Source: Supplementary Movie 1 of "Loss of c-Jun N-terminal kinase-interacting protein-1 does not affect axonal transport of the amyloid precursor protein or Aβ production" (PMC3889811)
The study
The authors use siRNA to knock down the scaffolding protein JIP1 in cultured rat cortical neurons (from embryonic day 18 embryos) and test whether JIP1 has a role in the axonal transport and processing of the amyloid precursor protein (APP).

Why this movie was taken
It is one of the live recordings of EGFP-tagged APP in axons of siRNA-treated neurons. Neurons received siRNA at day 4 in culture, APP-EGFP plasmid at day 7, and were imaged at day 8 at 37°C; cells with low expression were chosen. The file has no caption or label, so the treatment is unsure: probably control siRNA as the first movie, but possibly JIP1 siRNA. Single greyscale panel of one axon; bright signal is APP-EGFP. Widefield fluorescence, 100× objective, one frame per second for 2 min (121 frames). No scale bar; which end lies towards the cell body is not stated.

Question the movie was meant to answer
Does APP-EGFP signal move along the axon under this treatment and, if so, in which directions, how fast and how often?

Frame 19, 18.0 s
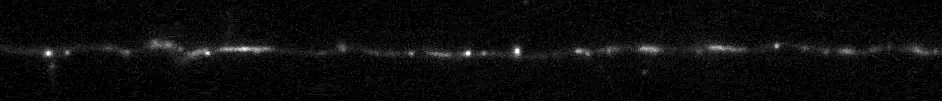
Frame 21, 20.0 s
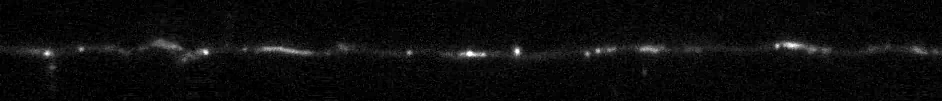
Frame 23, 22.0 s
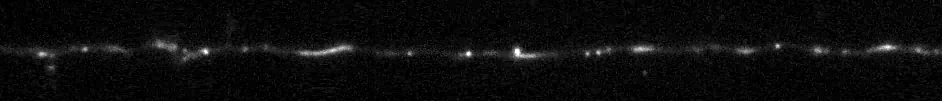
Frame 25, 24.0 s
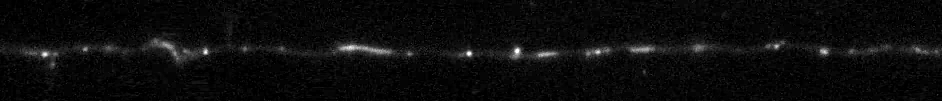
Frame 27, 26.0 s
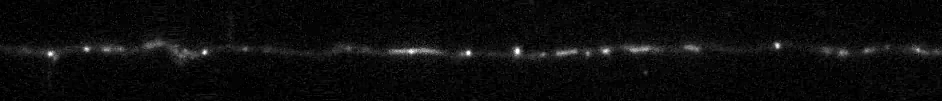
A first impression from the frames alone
Two different carriers roughly double their speed over the same stretch of axon, then slow again. Seen (by-eye positions on the contact sheets): the long carrier covers about 2% of the recorded axon per second at 18-24 s, nearly 4% at 26-28 s around the bright pair, and about 2.3% again from 34 s. The bright carrier, about 80 s later, covers about 2% per second at 103-106 s, about 4% at 106-109 s from the same place, and 2-3% at 116-120 s. This corrects my notes, which called the long carrier's steps nearly equal. The fast runner holds about 4% almost throughout, so the slower carriers seem to switch between its speed and about half of it. Inference: a local change in drag, microtubule number or modification, or axon calibre, or a switch between two motor states. The slower trailing carrier stalls within this same segment at 26-41 s, so the zone does not speed every carrier.

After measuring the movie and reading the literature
Cargoes change speed mid-run; shared zone unproven
Two packets of a nerve-cell protein really did speed up by about 1.8- and 2.3-fold on overlapping stretches of one axon and then slow down, but three of the four other packets that crossed the whole stretch kept their speed there, so a special fast zone is not established and ordinary speed switching by single packets is the likelier reading.

APP-EGFP carriers stream mainly rightwards along this axon. The first reader saw two, 80 s apart, speed up over the same middle stretch and slow again, and proposed a local change in the axon or a switch in motor state. The test that would identify the cause, a marker for motors, microtubules or calibre, cannot be run on this movie. The test for a shared position gives a borderline result that depends on the two carriers that prompted it.

The speed changes are real in both carriers. The long one moves at 20 px/s, then 35 px/s from 26 to 30 s, then eases to 28 and 23 px/s. The compact bright one moves at 18 px/s, then 41 px/s between x=452 and 618, then about 22 px/s, with a near-stall beside a stationary mass at x=650 where its identity is briefly uncertain. Drift, curvature, stretching and doubled frame intervals do not explain this. Bright smears more when fast, but only 2 of 4 fast frames are clearly smeared.

Is the place special? Six tracked carriers crossed the whole stretch. Three were faster inside it (in/out 1.3, 2.1 and 1.6); three were unchanged (0.95, 1.04, 1.01). The third faster one owes most of its ratio to slowing afterwards. Shifting every carrier's steps at random matches the pooled excess 5% of the time, but 35% of the time once the two original carriers are left out. The two profiles match no better than 23% of shifted versions, onsets differ by about 50 px, and two slow carriers stall inside. In favour of a zone, 4 of 6 had their fastest window centred there (p=0.14), and a seedless correlation with the two carriers masked is slightly faster at x=480. So a zone affecting some carriers stays possible, at perhaps one in five.

Change of speed within a run is common: 5 of 9 testable tracks here and 2 of 7 in the second movie change at least 1.8-fold, some through near-stalls. In that movie one long carrier halves its speed and then runs at 52 px/s where an earlier one passed at 39 px/s. Independent switching is therefore the better reading. That it reflects motor number, motor type or track is inferred.

The paper gives mean velocity and flux only. The nearest opened work shows stepwise speed in single retrograde axonal cargoes, attributed to active dynein number. What remains here is another example of a known behaviour. Testing for a zone needs many carriers on one axon and a microtubule marker.

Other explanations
1) Local fast zone acting on some carriers (drag, microtubule number, calibre): about 20%. For: 3 of 6 spanning carriers faster inside, pooled p=0.050 including the two that prompted the claim, and the masked lag peak at x=480. Against: 3 of 6 unchanged, stalls inside, p=0.35 without the two, different onsets. The diffuse shaft profile shows no obvious widening, but it is a poor, puncta-contaminated calibre proxy.

2) Slowing by the stationary mass at x=640-670, leaving the preceding stretch looking fast: about 8% as the whole account. For: Bright and FastLate (2 of 4 of the carriers clearly tracked past it) slow there. Against: Long crosses at about 28 and FastEarly at about 36 px/s, and it does not explain the accelerations before it.

3) Timing, drift, tilt or tracking artefact: about 2%. Against: slow carriers in the same gaps, steady parked spot, constant carrier length, blur trend. For: the shared largest step at 109-110 s.

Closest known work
Nearest: PMC11785820 (opened in passages): single retrograde cargoes in rat DRG axons show clustered constant-velocity segments, attributed to 1-5 active dyneins switching stochastically. Same: stepwise speed within one axonal run. Left as new: only an example with rightward-moving APP-EGFP carriers in cortical axons, and an unproven shared position.
PMC4674899 (opened): relates velocity of retrograde axonal endosomes to dynein number; different cargo and direction.
PMC9817212 (opened): change-point analysis of motor-driven quantum dots in vitro.
PMC7873188 (opened): C. elegans vesicles pause at repeated axonal positions taken as microtubule ends while others traverse; position-dependent, but pauses, not acceleration.
PMC6245579 (opened): review of wall drag and parallel microtubules; mechanism only.
PMC6896704 (opened): APP-EGFP in rat cortical neurons, 1 s interval, 100 ms exposure; overall run speeds.
PMC10288942 (opened): kinase control of APP vesicle motility; no local speed map in the passages read.

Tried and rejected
Irregular frame intervals, stage drift, path curvature, and tilt or stretch: rejected as causes of the doubling. Position sharing by profile correlation, random windows, circular shifts of all spanning tracks, and seedless lag correlation with an injected control: mixed, see best_explanation. The injected control shows the seedless test has limited power (clear at one of three zone windows). Calibre from diffuse signal: no clear match, poor proxy. Tracks were seeded from positions read on the kymograph, so faint-carrier steps are less certain, and short tracks (S1, S2, S3) do not span the stretch. Pixel size is not stated, so no µm/s. One last search on tubular APP carriers was refused by the limit; older closed papers are unchecked.

